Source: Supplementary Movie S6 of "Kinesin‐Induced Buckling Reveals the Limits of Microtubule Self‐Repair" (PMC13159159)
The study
The authors use purified proteins on glass, without cells, to test how bending and motor activity affect the microtubule lattice and whether free tubulin enters it.

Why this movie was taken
It is an example from the buckling assay. A capped GDP microtubule (magenta, ATTO-565 calf brain tubulin) is held at its biotinylated seed, the minus end, on streptavidin-coated glass carrying truncated human kinesin-1-GFP. ATP lets the fixed motors push on the filament. It was exposed to 5 µM green (ATTO-488) tubulin for 15 min at 37°C, then free green tubulin was washed out, and it was filmed in ATP buffer with 2 µM unlabelled tubulin. Green on the filament reports tubulin added during the exposure; scattered green specks are not explained. Single two-colour panel, confocal, 63x; 106 frames, about 0.6 s apart, clock 0 to 63 s. Scale bar 2 µm. Labels in the first frame read Tip growth, Seed, Incorp 1 and Incorp 2 (the authors' readings).

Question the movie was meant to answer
How does the filament's shape change over time, and where is green signal on it and does it stay with the filament as it moves?

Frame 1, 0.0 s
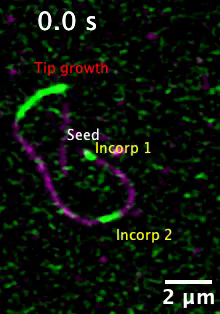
The system is a single microtubule, a tube of αβ-tubulin dimers, anchored by its seed while surface-bound kinesin-1 works along its length. Kinesin-1 is known to step toward the plus end, so motors fixed to glass drive the filament minus end first. Here that end is tethered, and ATP-powered pushing toward the seed should compress and buckle the GDP lattice. The experiment asks whether bent, motor-loaded lattice takes up free tubulin, with ATTO-488 tubulin recording what was added during the earlier exposure.

The filament is already strongly buckled. Its roughly 13 µm contour leaves the seed, turns through a hairpin-like loop and curves again near its free plus end. ATTO-488 tubulin forms a continuous stretch of about 2.5 µm at that end, as expected for growth beyond the cap. Two shorter patches, about 0.5 µm beside the seed and 0.9 µm in the loop, lie away from the tip and are flanked mostly by ATTO-565 lattice; the authors read them as incorporation. One frame cannot exclude material stuck to the glass or a break that regrew. The scattered specks may be kinesin-GFP or adsorbed tubulin. If the patches belong to the lattice, they should travel with it. A fainter filament segment lies nearby, its relation to this one unclear.

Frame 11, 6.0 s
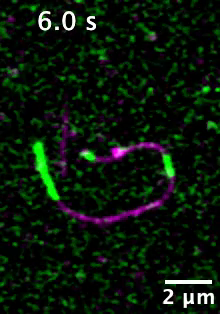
Surface-bound kinesin-1 is driving the microtubule lengthwise toward its tethered minus end. The free tip first swings about 1.5 µm in 0.6 s, faster than motors step, and the plus-end segment is straight by 1.2 s, so stored bend was probably released. It then retreats along the track ahead of it at 0.7-0.9 µm/s, within the range known for kinesin-1, until about 4.2 s. Because the seed stays put, the advancing lattice cannot slide past it, so the loop bulges away and the seed-proximal part swings sideways into an S-shaped bend. From 4.8 s the retreat slows to about 0.35 µm/s, perhaps because the tightening bend resists the motors. Compression by the motors best explains this directional movement; thermal bending alone would not.

The loop patch of ATTO-488 tubulin moves more than 3 µm yet stays about 4 µm from the seed along the contour and 6 µm from the tip segment. It therefore travels with the lattice, which argues against material stuck to the glass; a break that regrew remains possible. The patch beside the seed barely moves, so it does not provide that test. The tip segment stays about 2.5 µm long. The bright ATTO-565 spot now overlapped by the filament was already there, and the faint neighbouring filament does not move with this one, so both are probably separate.

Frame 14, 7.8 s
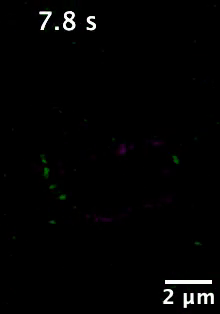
Kinesin-1 keeps driving the microtubule toward its tethered seed at the reduced pace reached earlier. The plus-end segment advances about 0.35 µm by 7.2 s, or roughly 0.3 µm/s. The lattice ahead of it still cannot pass the anchor, so the hairpin bulges slightly further outward. Kinesin-1 is known to slow under opposing load, so the tighter bend may be resisting the motors; fewer engaged motors would look similar.

The loop patch of ATTO-488 tubulin shifts and turns with the curving lattice, staying bounded by ATTO-565 lattice on both sides, which again fits tubulin held in the filament. The patch beside the seed turns slightly, too little to settle whether it is in the lattice.

At 7.8 s, both dyes and the surface specks dim together within one frame, pointing to a brief focus or illumination loss rather than depolymerization. The remaining traces still follow the filament's path, but the gaps cannot be read as breaks or lost tubulin.

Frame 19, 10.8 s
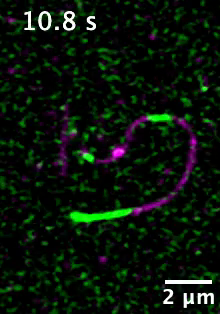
Kinesin-1 keeps feeding the plus-end segment toward the tethered seed, and faster than before: the free end retreats about 3 µm in 3 s, near 1 µm/s and still plausible for kinesin-1 at 37°C. The slowdown at 7.2 s was therefore transient. The hairpin meanwhile opens into a broad, rounded arch, and the seed-proximal lattice steepens its S-bend, so the excess length is taken up by sideways displacement. That widening may have relieved the load on the motors; changing motor engagement could do the same.

The loop patch of ATTO-488 tubulin travels almost 2 µm and turns with the arch, still about 3.9 µm from the seed and 6 µm from the tip segment, strengthening the case that it is part of the lattice. The seed-side patch only tilts slightly, so its test remains weak.

Both dyes and the background recover together with the filament continuous, supporting an optical dropout; the later brightening is not evidence of tubulin uptake.

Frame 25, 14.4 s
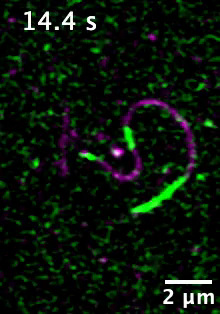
Kinesin-1 keeps sliding the microtubule minus end first along its own track, and the excess length now goes mainly into a second bend beside the tethered seed. The free tip retreats about 2.6 µm, nearly pausing around 12.0-12.6 s and then approaching 1 µm/s, while the arch keeps roughly its width. Lattice passes over the arch's crest and down its inner limb, folding the seed-proximal S-bend into a tight U of roughly 0.5 µm radius. The lattice stays continuous, though protofilament-scale damage would be invisible. The pause may reflect motors detaching or building force against the bend.

The loop patch of ATTO-488 tubulin goes over the crest, turns about 110° and heads down toward the seed, still about 1 µm long, 4 µm from the seed and 6 µm from the tip segment. The filament meanwhile pulls clear of the bright ATTO-565 spot, which stays put, confirming it as separate surface material and showing how differently the moving patch behaves. The seed-side patch barely moves, so its test remains weak.

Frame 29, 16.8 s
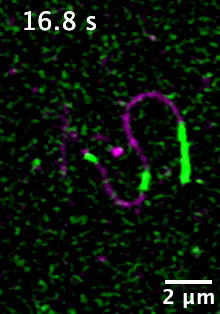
Kinesin-1 keeps driving the microtubule toward its tethered seed at about 1 µm/s, and length fed over the arch now enlarges the seed-side bend. The U pushes about 1 µm farther outward and rounds to roughly 0.7 µm radius, perhaps lowering the bending energy. The tip segment retreats about 2.5 µm, staying close to its old route and turning about 60° to run along the arch's outer limb. That limb moves inward, narrowing the arch from about 3 to 2.4 µm; elastic straightening of the free end and local motor pull could both contribute.

The loop patch of ATTO-488 tubulin moves about 1.9 µm down the inner limb to the rim of the U, keeping its length and its contour distances from seed and tip, so transport with the lattice has now survived repeated bending. The seed-side patch pivots about 15° as the adjoining filament steepens, modest support that it too is attached. No break is visible.

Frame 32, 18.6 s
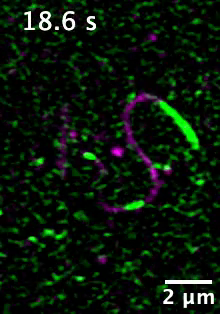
Kinesin-1 keeps pushing the microtubule toward its tethered seed, at about 0.7 µm/s on average, while the plus-end segment leaves its old route. It straightens and swings its tip about 0.9 µm outward by 18.0 s, then curves back partway by 18.6 s. The tip has probably lost its hold on surface motors, leaving elastic recoil, thermal motion or brief rebinding to move it. Lattice fed over the arch widens the seed-side U from about 1.8 to 2.6 µm.

The loop patch of ATTO-488 tubulin rounds the U, turning about 60° with its length kept, still about 4 µm from the seed and 6 µm from the tip segment.

From 18.0 s, ATTO-565 signal fades between the seed and the U, leaving a gap of roughly 1.3 µm. That stretch may have buckled off the glass and out of focus; a break is also possible, and only reappearance or separation would decide.

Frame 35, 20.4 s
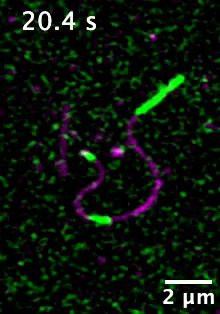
The free plus-end segment now springs loose while kinesin-1 keeps feeding the rest of the microtubule toward its tethered seed. Up to 19.8 s the tip moves about 1 µm/s, within the motor's range, and the ATTO-488 tip segment becomes more sharply bowed, probably because something near its end still holds it. By 20.4 s it is straight and its tip has swung about 1.8 µm in one 0.6 s frame, about 3 µm/s and too fast for kinesin stepping. Elastic recoil after motor detachment fits best, and the upper arch disappears with it.

The ATTO-565 gap beside the seed fills in by 19.2 s with the lattice continuous, so the earlier fading was probably out-of-focus lattice rather than a break. Newly fed length widens the seed-side U from about 2.6 to 3.6 µm.

The loop patch of ATTO-488 tubulin advances about 1.6 µm around the U, still about 4 µm from the seed and 6 µm from the tip segment. The patch therefore stays with the lattice through the tip's release.

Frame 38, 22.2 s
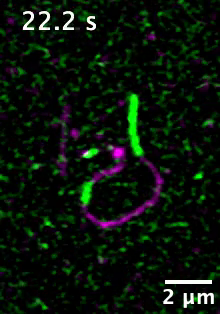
Kinesin-1 keeps driving the microtubule toward its tethered seed: the base of the ATTO-488 tip segment advances steadily at about 1 µm/s. The free tip moves less evenly. The tip segment bows by 21.6 s, as if its end were held again, then nearly straightens as the tip swings about 1.2 µm in 0.6 s. Another release with elastic recoil fits best.

The fed length now goes mainly into the seed-proximal bend, which bulges about 0.8 µm toward the plus-end arm, while the large U stops widening. The bend and the plus-end arm now lie close together.

The loop patch of ATTO-488 tubulin travels about 1.7 µm around the U and turns roughly 90°, keeping its length and contour positions. The seed-side patch pivots about 45° about its seed end as the adjoining bend swings, the best evidence so far that it is attached to the filament.

ATTO-565 lattice beyond that patch fades again by 22.2 s and the bend overlaps the stationary bright spot, so defocus is likely but continuity there is uncertain.

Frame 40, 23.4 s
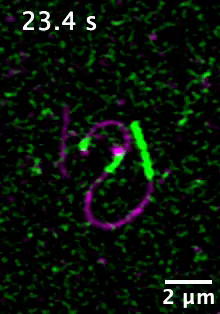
The compressed seed-side lattice buckles over into a rounded arch within 0.6 s, while kinesin-1 keeps feeding the plus-end arm at about 1.1 µm/s. The filament becomes an S of two opposed bends. The loop patch of ATTO-488 tubulin first moves at about 1.7 µm/s, faster than the feed, so elastic release of stored bending, perhaps as motors let go, probably adds to the pushing. The large U narrows from about 3.4 to 2.8 µm, so bend is being redistributed along the filament.

ATTO-565 lattice is now continuous from the seed through the arch, making defocus the better explanation for the earlier fading. The loop patch keeps its 1 µm length and stays about 4 µm from the seed. The seed-side patch does not swing back but turns on in the same direction as before, until it points from the seed toward the new arch. This follows the adjoining lattice and is further evidence of attachment; it also suggests that the seed lets the lattice change direction at the anchor. The tip segment pivots but stays nearly straight, with no sign of being held.

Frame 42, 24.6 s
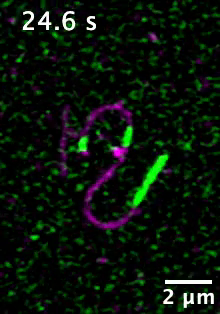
Kinesin-1 still drives the microtubule minus end first, and the motion is now orderly: lattice runs through the large U while the U largely keeps its place. The base of the tip segment and the loop patch of ATTO-488 tubulin advance about 1.3-1.5 µm in 1.2 s, slightly above 1 µm/s. The earlier burst of elastic movement has therefore ended. Surface motors probably hold the U to its path, so the fed length collects in the seed-side arch, which rises about 0.7 µm.

The tip segment stays straight and rotates about 45° outward as its base enters the bend, as expected for a free end trailing along the curve's tangent.

The loop patch crosses the stationary ATTO-565 spot and emerges with similar length, about 4 µm from the seed, again moving with the lattice. The seed-side patch pivots upright with the steepening arch limb, consistent with attachment. A faint ATTO-565 speck fixed to the glass lies beside the tip segment's base, so the slight offset there is not evidence of a break.

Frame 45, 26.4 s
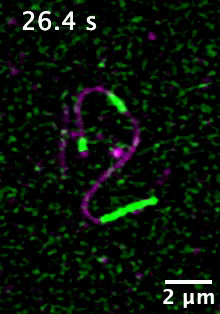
Kinesin-1 keeps driving the microtubule toward its tethered seed, and length is passing from the large U into the seed-side arch. The base of the tip segment moves at about 0.9 µm/s on average, leaving the U a tight hook as the plus-end arm runs through it. The arch rises about 0.7 µm, then more slowly as its outer limb bulges sideways.

The tip segment bows by 25.8 s, then straightens and rotates about 25-30° outward within 0.6 s. Brief tip binding followed by elastic release would explain this, though weaker than the earlier recoil.

The loop patch of ATTO-488 tubulin travels about 1.5 µm and turns nearly 60°, still about 4 µm from the seed and 6 µm from the tip segment. The seed-side patch hardly moves, adding no new test.

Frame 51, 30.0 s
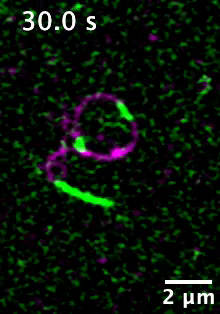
Kinesin-1 probably keeps driving the microtubule minus end first, but stored bend now moves the lattice in two directions. The large U flattens toward the seed, its tip-side base jumping about 0.8 µm between 27.6 and 28.2 s, fast enough to suggest elastic release. The tip segment, having pivoted about 45°, then holds its direction and slides base first at roughly 0.7 µm/s, as if motors had re-engaged it.

The loop patch of ATTO-488 tubulin advances until 28.2 s, then reverses about 1.3 µm as the seed-side arch rounds into a nearly closed ring about 2.6 µm across. It remains about 4 µm from the seed and 6 µm from the tip segment, so changing shape, not patch slippage along the lattice, explains the reversal. The seed-side patch tilts with its adjoining lattice, again consistent with attachment.

The plus-end arm now overlaps the seed and reaches the faint neighbouring filament. The small ring there may be the two filaments crossing, so continuity through it is uncertain.

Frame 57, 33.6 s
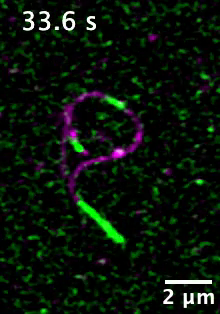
The plus-end arm now moves tip-first, opposite to the direction kinesin-1 drives it, so stored bending has probably overcome a weakened motor grip. From 30.0 to 33.0 s the base of the tip segment drifts outward unevenly, averaging about 0.3 µm/s. It then jumps 0.5 µm by 33.6 s, as the tip swings about 0.9 µm and the hook opens into a gentler curve. That late step suggests release of a remaining motor hold. The ATTO-488 tip segment stays about 2.6 µm long, so the tip's outward movement is not growth.

The seed-side ring skews outward, and the loop patch of ATTO-488 tubulin moves about 0.5 µm back toward the ring's crest, turning about 25° with it and regaining part of the distance it had just lost. It does so while the arm drifts the other way, still about 6 µm from the tip segment, so the ring is changing shape rather than the whole filament sliding. The arm lifts clear of the seed-side patch, which stays near the anchor with ATTO-565 lattice at both ends.

The small ring disappears as the hook crosses the faint neighbour, which stays behind. It was therefore an overlap of two filaments, and this microtubule appears continuous there.

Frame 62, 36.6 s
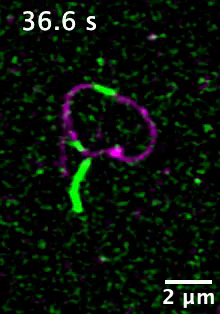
Kinesin-1 has probably regained its grip, because the microtubule again slides minus end first. The tip-first excursion was therefore temporary. The base of the ATTO-488 tip segment retreats about 1.8 µm, accelerating to roughly 1.1 µm/s between 34.2 and 35.4 s, then slowing to about 0.4 µm/s. The free tip swings round to trail behind, its end briefly hooked at 35.4 s as if held, then released.

The fed length first pushes the large U and the outer limb outward by about 0.6 µm. Only after 35.4 s does the seed-side arch rise, carrying the loop patch about 0.7 µm; the patch remains about 4 µm from the seed and 6 µm from the tip segment. The late slowdown fits rising bending load or fewer engaged motors.

By 36.6 s the plus-end arm meets the tip segment at a sharp corner overlapping the seed. This could be a tight bend, but overlap could hide local damage or a break. The seed-side patch barely moves, adding no new test.

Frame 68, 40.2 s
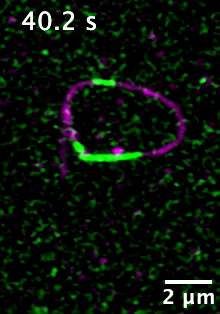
Kinesin-1 keeps sliding the microtubule minus end first, after its sharp corner beside the seed springs open. By 37.2 s the tip segment has straightened and its end has swung about 1 µm, faster than the sliding, which suggests elastic release. Continuous ATTO-565 lattice joins it to the arm, so that corner was probably a reversible bend rather than a break.

The base of the tip segment then advances unevenly, averaging about 0.65 µm/s. This length goes mainly into the large U, which extends about 1.2 µm away from the seed while its outer limb bows inward. Between 39.6 and 40.2 s that limb flips outward and the loop rounds into an oval, probably because a local motor hold let go and curvature spread out.

The loop patch of ATTO-488 tubulin shifts only about 0.5 µm and partly returns, still about 4 µm from the seed and 6 µm from the tip segment. The seed-side patch stays by the anchor. The free tip ends beside it, but contact or overlap there does not show that the ends joined.

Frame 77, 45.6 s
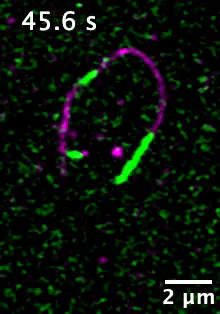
Kinesin-1 first slides the microtubule minus end first, then progress stalls and stored bend relaxes sideways. By 42.0 s the ATTO-488 tip segment has retreated about 1.3 µm, near 0.7 µm/s. The large U hardly extends, so the fed length instead lifts the limb beyond the loop patch into a new crest. ATTO-565 is faint there at 42.0 s but continuous by 43.2 s, so brief defocus is likelier than a break.

The tip then nearly stops beside the stationary bright spot and its segment bows, perhaps because the end is held. From 43.8 s it straightens and pivots about 40°. Between 44.4 and 45.6 s its middle barely moves while the outer limb swings inward, rounding the arch: elastic relaxation fits, possibly around a remaining motor.

The free tip leaves the seed-side patch cleanly, so they had not joined. That patch pivots about 40° around its seed end as the adjoining limb shifts, supporting attachment. The loop patch shifts and tilts, its contour position essentially unchanged.

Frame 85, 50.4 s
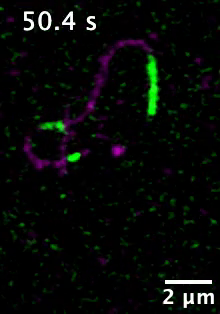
Kinesin-1 regains its drive after the stall, sliding the microtubule minus end first into a new buckle beside the tethered seed. The base of the ATTO-488 tip segment barely moves before 46.2 s, then retreats at about 0.65 µm/s, rising to 0.8-1 µm/s after 48.6 s. The seed-side limb starts bulging before that feed resumes, so relaxing curvature probably began the buckle and the motors enlarged it. It extends about 1.5 µm beyond the stationary faint neighbour, while the large arch hardly rises and narrows as its inner limb becomes S-shaped.

The loop patch of ATTO-488 tubulin travels about 2.5 µm and passes over that neighbour, pausing for about one frame there, its contour position essentially unchanged, so it belongs to the moving filament. Where the two overlap, the neighbour's ATTO-565 shows through the patch, whereas the patch away from the overlap carries almost none. The seed-side patch tilts about 25° as the adjoining limb swings, modestly supporting attachment. The tip segment trails freely, unchanged in length.

Both dyes and the background dim at 50.4 s, and the patch itself is poor in ATTO-565, so the gap there is not evidence of a break.

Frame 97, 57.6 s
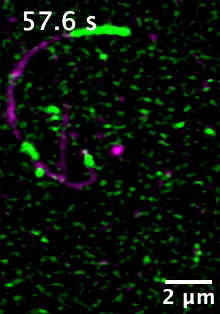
The compressed microtubule snaps through. Kinesin-1 first feeds the plus-end arm at about 0.7 µm/s, deepening its S-bend, then nearly stalls after 52.8 s, as expected if bending load builds. Between 54.0 and 55.2 s the S flips into one broad arch, its middle sweeping nearly 4 µm while the base of the ATTO-488 tip segment barely moves. That is too fast for motor stepping, so elastic release after motors let go fits best. At 54.6 s the sweeping middle, loop patch included, vanishes from both dyes while both ends stay visible; it returns whole 0.6 s later, so fast or out-of-focus motion explains the gap better than a break. Feeding then resumes at 0.8-1 µm/s, probably against less load, and folds the seed-side lattice into a new tight hook.

The loop patch of ATTO-488 tubulin jumps about 1.8 µm with the snap, then slides seedward, still about 4 µm from the seed and 6 µm from the tip segment. The seed-side patch swings roughly 90° around its seed end with the hook, now strong evidence of attachment. The faint neighbour stays behind.

ATTO-565 lattice is continuous again by 52.8 s. ATTO-488 background specks brighten everywhere at 57.6 s, so the new spot beside the loop patch is not evidence of uptake.

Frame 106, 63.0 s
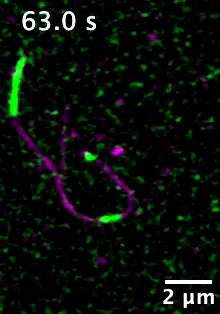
Kinesin-1 now drives the microtubule minus end first without a stall or snap. The base of the ATTO-488 tip segment slides about 5 µm at 0.7-1.1 µm/s, so motor drive outweighs bending resistance. The upper arm mostly reuses its track, while fed length expands the tight seed-side hook into a loop extending about 1.5 µm farther out. As the hook widens, its curvature eases, which probably limits the opposing load. After 61.2 s the inner limb swings outward, broadening the loop.

The loop patch of ATTO-488 tubulin travels about 4.6 µm and turns about 60°, still about 4 µm from the seed and 6 µm from the tip segment. The seed-side patch pivots a further 25-50° around its seed end, mostly before 59.4 s, and has now turned through one full circle about the seed since the start. The spot beside the loop patch is gone by 58.2 s, so it was not stable lattice tubulin.

Through 63 s of buckling, both patches stayed with a filament showing no lasting visible break. The loop patch also stayed nearly free of ATTO-565, like the tip segment. This supports stable tubulin within the filament wall rather than on its outside, but its entry happened before filming, so earlier breakage and regrowth or joining remain possible.

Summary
Kinesin-1 fixed to the glass steps toward the plus end and so pushes this microtubule minus end first. The biotinylated seed holds the minus end, so the pushing cannot move the filament away and buckles it instead. Advancing lattice flows through bends, mostly at 0.6-1.1 µm/s, with slower spells and stalls, and storing elastic energy. In other gliding assays kinesin moves microtubules at up to about 1 µm/s [PMC3108588].

From 0 to 16.8 s the hairpin becomes an arch with a U beside the seed. At 20.4 s the free plus end springs loose at about 3 µm/s, too fast for motor stepping, and by 23.4 s the bends rearrange. From 30 to 33.6 s the plus-end arm drifts backward, probably because motor grip weakens, and drive returns by 36.6 s. Stalls recur near 43 and 53 s, and at 54.0-55.2 s an S-bend snaps into one arch. Steady pushing then expands a seed-side hook until 63 s. The filament shows no lasting visible break: stretches that fade return within a few frames, whereas in the study's breakage movie the pieces separate and one glides away.

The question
The movie clearly answers where the signal is and whether it stays. ATTO-488 tubulin lies in a tip segment of about 2.5 µm, a loop patch of about 1 µm and a patch of about 0.5 µm beside the seed. The loop patch stays about 4 µm from the seed and 6 µm from the tip segment while the filament changes from hairpin to S, ring and loop (0.0, 16.8, 24.6, 36.6, 63.0 s). The seed-side patch pivots with adjoining lattice (20.4-24.6, 43.2-46.8, 55.2-59.4 s).

The loop patch carries almost no ATTO-565, little more than the tip segment and far less than the neighbouring shaft. Tubulin bound to the outside would leave the older lattice visible beneath it, as the neighbouring filament is when the patch crosses it, so outside binding is unlikely. The wall there is nearly all new tubulin. Micrometre-long repair stretches have been reported on capped GDP microtubules gliding on kinesin-1 [PMC7611741], but a segment regrown after a break, or joined end to end, would look the same. The seed-side patch is too short to test this way. Because entry preceded filming, the movie only partly supports incorporation into intact lattice.

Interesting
1. By 63.0 s the seed-side lattice and both patches nearly regain their starting positions, after the seed-side patch has turned one full circle about the seed, with no clear reversal, while the free end swings both ways. The seed probably swivels. Another movie of the study labels pivoting around the seed as less frequent, and simulated filaments pinned without a fixed direction rotate one way unless motors near the pin act as a clamp [PMC12056559]. The turn is clear; whether it repeats is unknown. Longer movies with different seed biotin densities would test it.

2. The ATTO-488 tip segment keeps its length for 63 s in only 2 µM tubulin, although it appears to extend beyond the cap. Kinesin-1 binding can expand the lattice and its stepping can stabilize or damage microtubules depending on conditions [PMC10022682], so it might protect the tip; slow exchange or the buffer might do so instead. The length is clear; the cause is a guess. Compare tips without kinesin and with no free tubulin.

3. Tight bends, including the sharp corner at 36.6 s, and the fast snap at 54.0-55.2 s leave no visible break. Damage may be absent, too small to see, or repaired invisibly by unlabelled tubulin. Reversibility is fairly certain; repair is unknown. Film with a third tubulin dye present, then image the same bends by cryo-electron tomography.

